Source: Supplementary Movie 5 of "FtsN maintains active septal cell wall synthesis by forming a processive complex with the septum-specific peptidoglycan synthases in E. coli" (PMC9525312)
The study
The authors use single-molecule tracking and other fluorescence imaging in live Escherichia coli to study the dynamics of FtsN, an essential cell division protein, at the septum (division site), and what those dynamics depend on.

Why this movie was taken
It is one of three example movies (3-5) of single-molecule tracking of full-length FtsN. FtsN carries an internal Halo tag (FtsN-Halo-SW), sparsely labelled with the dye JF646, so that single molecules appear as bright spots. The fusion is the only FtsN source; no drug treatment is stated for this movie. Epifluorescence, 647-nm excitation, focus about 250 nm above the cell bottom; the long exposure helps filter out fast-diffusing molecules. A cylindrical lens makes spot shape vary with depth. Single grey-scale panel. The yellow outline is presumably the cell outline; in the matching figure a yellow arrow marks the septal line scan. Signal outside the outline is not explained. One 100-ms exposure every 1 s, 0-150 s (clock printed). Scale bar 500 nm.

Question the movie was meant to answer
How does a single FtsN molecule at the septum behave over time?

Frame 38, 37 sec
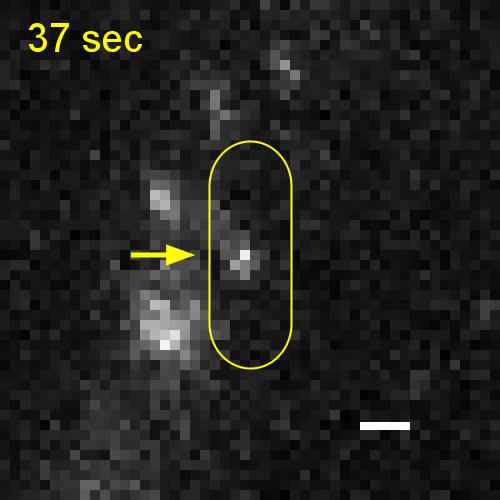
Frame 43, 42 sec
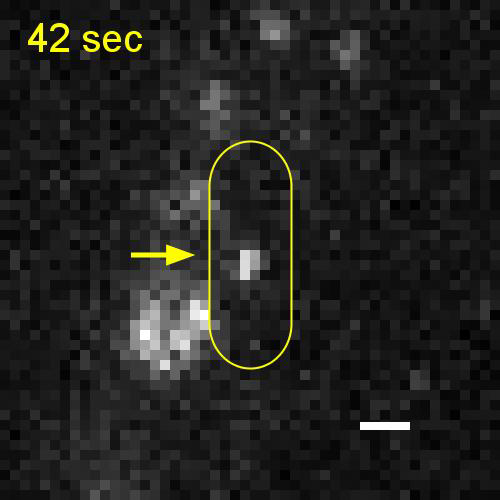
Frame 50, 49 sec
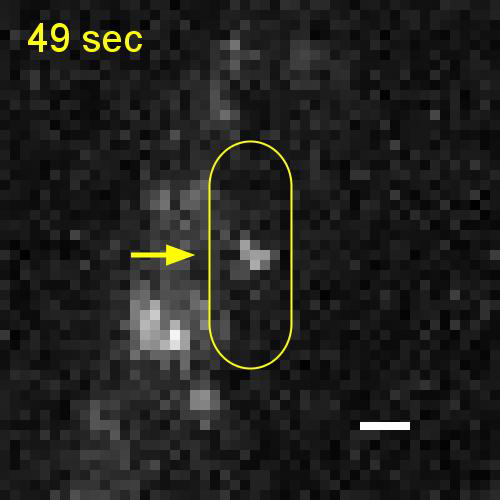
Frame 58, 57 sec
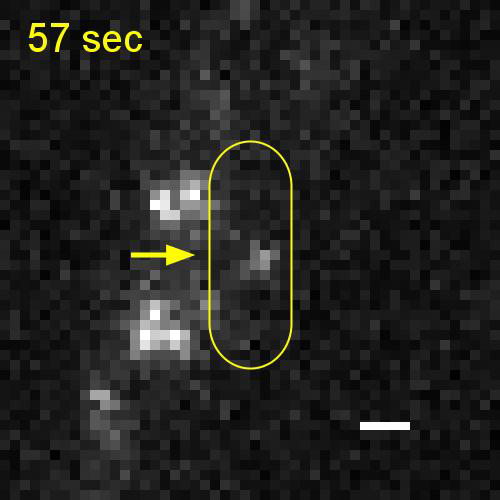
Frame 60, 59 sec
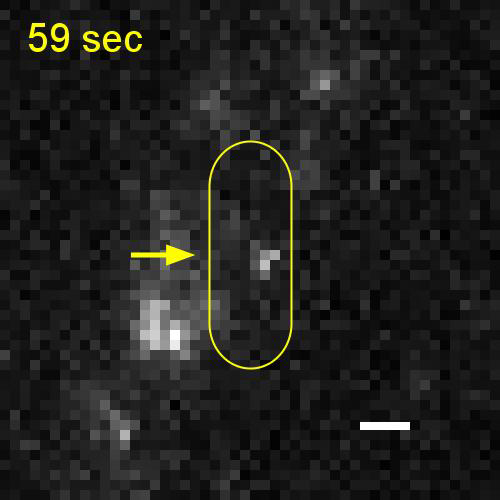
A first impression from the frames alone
FtsN switches from a hold to a sustained directional run across the septum. Frames: FtsN stays about 70-100 nm short of the axis from about 30 to 37 s. It then crosses at 42-43 s and lies about 130 nm past the axis by 55 s, roughly 11 nm/s, while the bright patch beside the cell does not move with it. Established: active FtsWI moves at about 8 nm/s and FtsZ-driven FtsWI at about 30 nm/s. Inference: FtsN joined, or restarted with, a synthase making wall. This suggests that FtsN can be a moving member of the active complex as well as a static activator on denuded glycan.

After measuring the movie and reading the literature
FtsN pauses, then runs across the septum
One tracked spot of the division protein FtsN creeps slowly near one side of the division site for about 37 seconds, crosses the middle at about 13 nm per second, then slows, and the authors already plot and explain this same track in their figure.

The movie follows one labelled FtsN spot in one cell. What drives it cannot be tested here: nothing else is labelled and no drug is used. What can be tested is the motion, and the first reader described it correctly. Sub-pixel fits place the spot about 85 nm before the cell axis at 34-37 s, at the axis at 42-43 s, and 120 nm beyond it at 55 s. The slope over 38-55 s is 11.9±1.0 nm/s. A piecewise fit starts the run at 37 s and slows it at about 52 s, with 13.5 nm/s between (95% interval 11.6-17.6). A ramp beats one to three jumps. The stationary end of the track and the stationary Movie S3 give no comparable slope. Movie S4 shows only a weaker change of speed.

Some measurements weaken the picture. The wait is not a complete stop: the spot creeps at 2.4 nm/s, and the authors' near-flat segment is tilted too. The run's edges depend on the model; a single ramp spans 33-60 s at 10 nm/s. The profile widens slightly at 47-54 s. The neighbouring patch does not move sideways during the run, which argues against stage drift, but it is a poor reference: it contains many molecules and wandered about 100 nm vertically.

The reader's biology, FtsN travelling as a member of the active synthase complex as well as sitting on denuded glycan, is the paper's main conclusion. Figure 2c is this track. The paper then does most of the proposed tests on 256 moving segments: one population at 9.4 nm/s matching slow FtsWI, unchanged in four FtsZ GTPase mutants, depleted by aztreonam, fosfomycin or FtsW block, faster with hyperactive FtsI in rich medium. Its model draws the stationary-to-processive exchange. Applying it to this spot is an inference. The run lies in the upper tail of that distribution, so an FtsZ-driven episode is unlikely but not excluded.

Two points remain. The plotted 15 nm/s run covers about 345 nm in 21 s; lateral unwrapping of the movie gives about 217 nm. The authors used three-dimensional data and the spot's shape does change with time, so depth motion may account for this; I could not calibrate it. Brightness about doubles at 114-121 s, near the end of the reported reversal, which steps fit as well as a ramp.

Related work finds synthesis-driven movement for FtsB in E. coli and for FtsW, PBP1 and DivIB in S. aureus, where some molecules also reverse. The finding is real, but it is the published message of this movie, so interest as a new lead is low.

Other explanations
(1) Run on the FtsZ track: about 10%. For: above the slow mean, and the FtsZ distribution is broad enough to include it (Figs 1g, 2d). Against: full-length FtsN fits one slow population better than two and is unaffected by FtsZ mutants. Not testable for this molecule. (2) Drift or cell rolling: about 3%. Against: during 38-52 s the neighbouring patch's x slope is -0.1±1.2 nm/s, its mean x stays within about 13 nm over 28-62 s, and it does not correlate with the spot (r = -0.12). Weakness: the patch is many molecules, its y-centroid wandered by about 100 nm at 30-60 s relative to the start, and rolling of this cell alone cannot be excluded. (3) Handover to a second molecule or a spot hop: about 2%. Against: steps fit worse than a ramp and one peak shifts. For: slight widening at 47-54 s. (4) Localisation noise: rejected. (5) One constant speed distorted by lateral projection: rejected; six centre/radius choices leave 2.7-4.0 before, 13.1-13.4 during and 4.9-6.8 nm/s after.

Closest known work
Nearest: PMC9525312 (source, opened): same molecule, same switch, same explanation; nothing is left as new beyond the measured creep, the interval estimates and the unreconciled 345/217 nm. PMC10390529 (opened): E. coli Halo-FtsB moves in fast (about 33 nm/s) and slow (about 8 nm/s) populations and restates that FtsN is in the slow active complex; a different protein. PMC10994846 (opened): S. aureus FtsW, PBP1 and DivIB move directionally, driven by PG synthesis and not FtsZ, and some molecules reverse direction; different species, no FtsN. PMC10994842 (abstract only): B. subtilis PBP2B, one PG-synthesis-driven population. PMC7840769 (abstract only): FtsZ-driven enzyme movement in E. coli by a Brownian ratchet, the rival mechanism. The earlier FtsW two-track paper (source's ref. 40) was not found by search and is known here only through the source text.

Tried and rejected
Pixel jumps, step models, drift, pure lateral projection and localisation noise as causes of the run. The late reversal (95-115 s) is less secure as a smooth run: ramp BIC 278 against 276 for three steps. Background-subtracted intensity about doubles at 114-121 s (about 750 to 1,480) then falls back, so a second molecule may briefly overlap there. That lies outside the claimed frames and was not pursued.

